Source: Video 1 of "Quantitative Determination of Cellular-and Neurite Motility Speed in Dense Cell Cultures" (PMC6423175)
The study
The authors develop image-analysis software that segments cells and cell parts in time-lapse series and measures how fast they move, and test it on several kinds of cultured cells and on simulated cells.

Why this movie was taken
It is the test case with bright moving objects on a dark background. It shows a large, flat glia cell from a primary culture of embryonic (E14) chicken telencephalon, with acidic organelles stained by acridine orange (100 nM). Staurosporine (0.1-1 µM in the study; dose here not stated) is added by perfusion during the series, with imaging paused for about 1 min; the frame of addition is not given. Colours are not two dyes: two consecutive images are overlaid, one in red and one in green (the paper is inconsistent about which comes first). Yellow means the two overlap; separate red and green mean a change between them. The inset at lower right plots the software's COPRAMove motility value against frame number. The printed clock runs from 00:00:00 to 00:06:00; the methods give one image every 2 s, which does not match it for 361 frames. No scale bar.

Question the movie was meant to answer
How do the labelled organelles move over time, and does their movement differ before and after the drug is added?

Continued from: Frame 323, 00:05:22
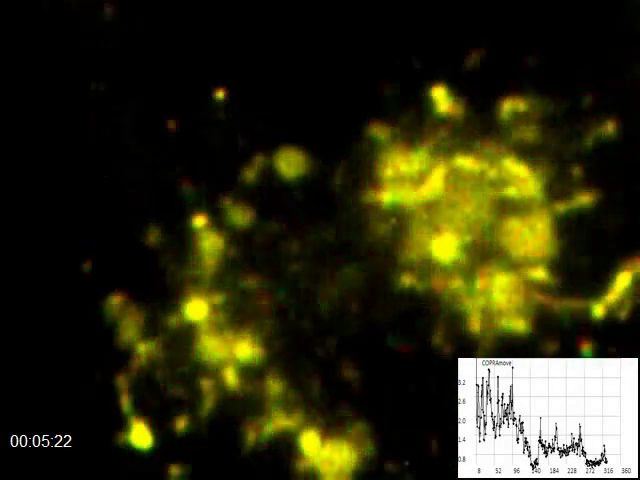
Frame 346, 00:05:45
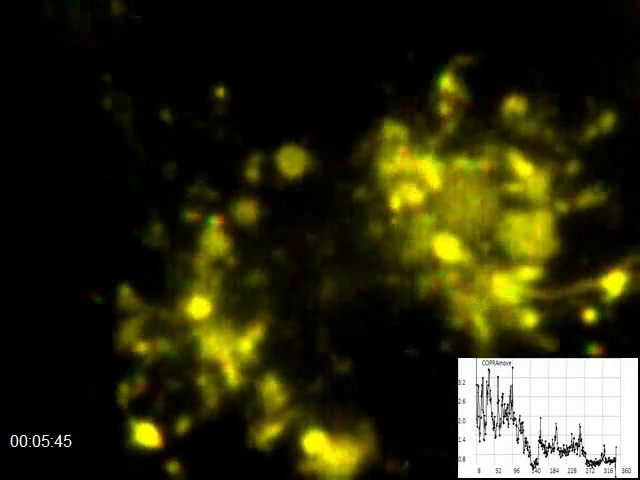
The glia cell keeps remodelling its acidic organelles slowly under staurosporine, with motility near 0.7 for most of the interval. The clearest event is at the marginal body. Its inner end steps away around clock 00:05:26 and from 00:05:30 is a separate small organelle, while the rest draws into a compact body. The strand from the main cluster now curves to that compact body rather than to the old inner end. A tubule that stays attached while a piece undocks or pinches off would explain this, and it weakens the idea of merely stalled, unconnected organelles.

In the main cluster, the band on its inner side breaks into clumps by 00:05:34, and a bright central body gradually elongates, through crowded organelles shifting or partly refocusing. In the opposite group, a small organelle forms a displaced pair around 00:05:34 and leaves its site, so short runs survive.

The last sharp excursion of the motility trace has no matching cell-wide movement, so it is not recovery.

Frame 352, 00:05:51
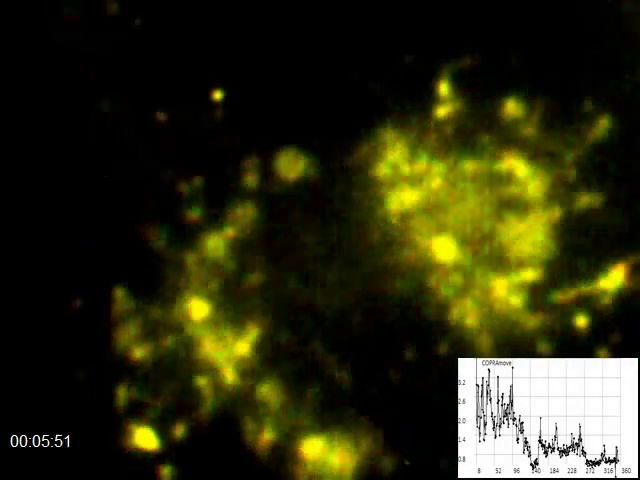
The glia cell's connection between its main cluster and the marginal body changes shape, while most other acidic organelles stay put. The strand, thin and curved onto the cluster at clock 00:05:45, is stouter and straighter by 00:05:48, and its inner end stops short of the cluster, still attached to the marginal body at 00:05:51. The gap outlasts the haze, so a tubule releasing its cluster contact and retracting, or pinching off, would fit. A tilted strand whose inner part left focus would look similar, so breakage is not established.

The rest is largely optical: large bodies brighten for one exposure around 00:05:46 while the isolated organelle fades, then haze covers the cluster until 00:05:50 and clears, again arguing against lasting dye leakage. Both groups shift slightly the same way, probably by drift; the small organelle below the strand shifts somewhat farther, perhaps by a short run. Motility stays near 0.7, consistent with the slow state under staurosporine.

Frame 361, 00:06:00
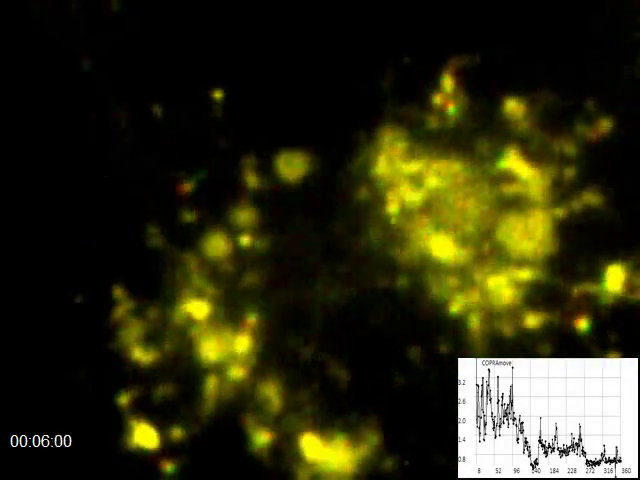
The glia cell ends the movie in its slow-transport state, still remodelling a few acidic organelles. The strand whose cluster contact I thought was lost keeps thinning from clock 00:05:54 and is only a faint stub by 00:06:00, while the marginal body rounds up and stays bright. This favours a tubule retracting into that body, probably once tension at its free end was lost, although the strand could still be tilting out of focus.

Short runs persist. The small organelle below the strand jitters, the lower member of the upper-edge pair splits into displaced spots from 00:05:57, and a small organelle in the opposite group is displaced at 00:06:00. Large bodies hold their places.

Motility ends near 0.7, against roughly 1.4-3.5 before staurosporine, with no sustained recovery. Organelle movement therefore slows after the drug without stopping, and retained dye argues against general loss of acidity. Without an untreated cell under the same light, photodamage cannot be excluded, nor can the affected kinase or motor be identified.

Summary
The glia cell traps acridine orange in acidic organelles, probably late endosomes and lysosomes, because proton pumping protonates the dye inside them. In other cells, kinesin and dynein move such organelles along microtubules in both directions [PMC9452499], in runs broken by pauses and tethering.

Before staurosporine, small organelles ran often, sometimes in file. Larger ones mostly waited, with occasional bursts, such as the brightest body's outward run between 00:01:04 and 00:01:12. Motility swung between about 1.3 and 3.5.

The drug label appears at 00:01:40. Movement was still near baseline over several images until about 00:01:57, then fell quickly: from about 00:02:05 consecutive images differed only about a quarter as much as before. A few small organelles still made short runs, one of them reversing at about 00:02:30, and the brightest body stepped outward at 00:04:18-00:04:31. A strand joining the main cluster to a marginal body persisted from about 00:04:33, then shrank to a stub by 00:06:00. The organelles kept their dye, so general acidity was probably preserved. Several cell-wide brightness changes were optical.

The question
The organelles move in a stop-and-go way, and their movement is clearly lower after the drug is added; that it is lower because of staurosporine is only partly answered. At 00:00:00 many small organelles form displaced pairs; at 00:04:08 and 00:06:00 most overlap between exposures. The best evidence is 00:02:40-00:04:15, when the images are about as sharp as at baseline, so blur cannot explain the lack of change. The printed motility agrees, falling to about 0.5 by 00:02:35, mostly 0.9-1.4 until about 00:04:15, and near 0.6-0.7 from 00:04:40. Its lowest stretches, however, coincide with brighter, less crisp images, and consecutive images do not differ less there, so a second slowing is not shown. Probable imaging gaps at 00:01:32 and 00:04:32 and focus shifts near 00:00:56, 00:02:37, 00:04:17 and 00:05:20 also disturb the picture. Light damage builds with time, acridine orange being a photosensitizer that harmed bladder cancer cells under blue light [PMC5658329], and there is one cell and no vehicle control. The clock disagrees with the stated interval, so absolute rates are unsafe.

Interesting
1. A thin strand linked the main cluster to the marginal body from about 00:04:33. It stayed attached while a piece separated at 00:05:26-00:05:30, then lost its cluster contact and shortened. A similar strand left the cluster and gathered into a marginal body at 00:00:03-00:00:26, before the drug, so this need not be a drug effect. It may be a tubular lysosome retracting; moderately sure, since tilt out of focus could mimic this. Fast z-stacks with LAMP1-GFP and labelled microtubules would test it.

2. The brightest body and the upper-edge pair repeatedly approached neighbours and separated (00:00:43-00:00:56, 00:03:53, 00:04:12-00:04:31). This suggests docking, perhaps brief content exchange, without full fusion. Separation is fairly certain, exchange unknown. Two differently dextran-loaded lysosome pools would show whether content passes.

3. Slowing came some 20-30 s after the label by the printed clock, and long runs became rare while one organelle could still reverse. This suggests motors that engage less often rather than lost tracks; confidence is low, because drug arrival and dose are unknown. Autofocused tracking with vehicle, reduced light, washout and selective kinase inhibitors would test it.

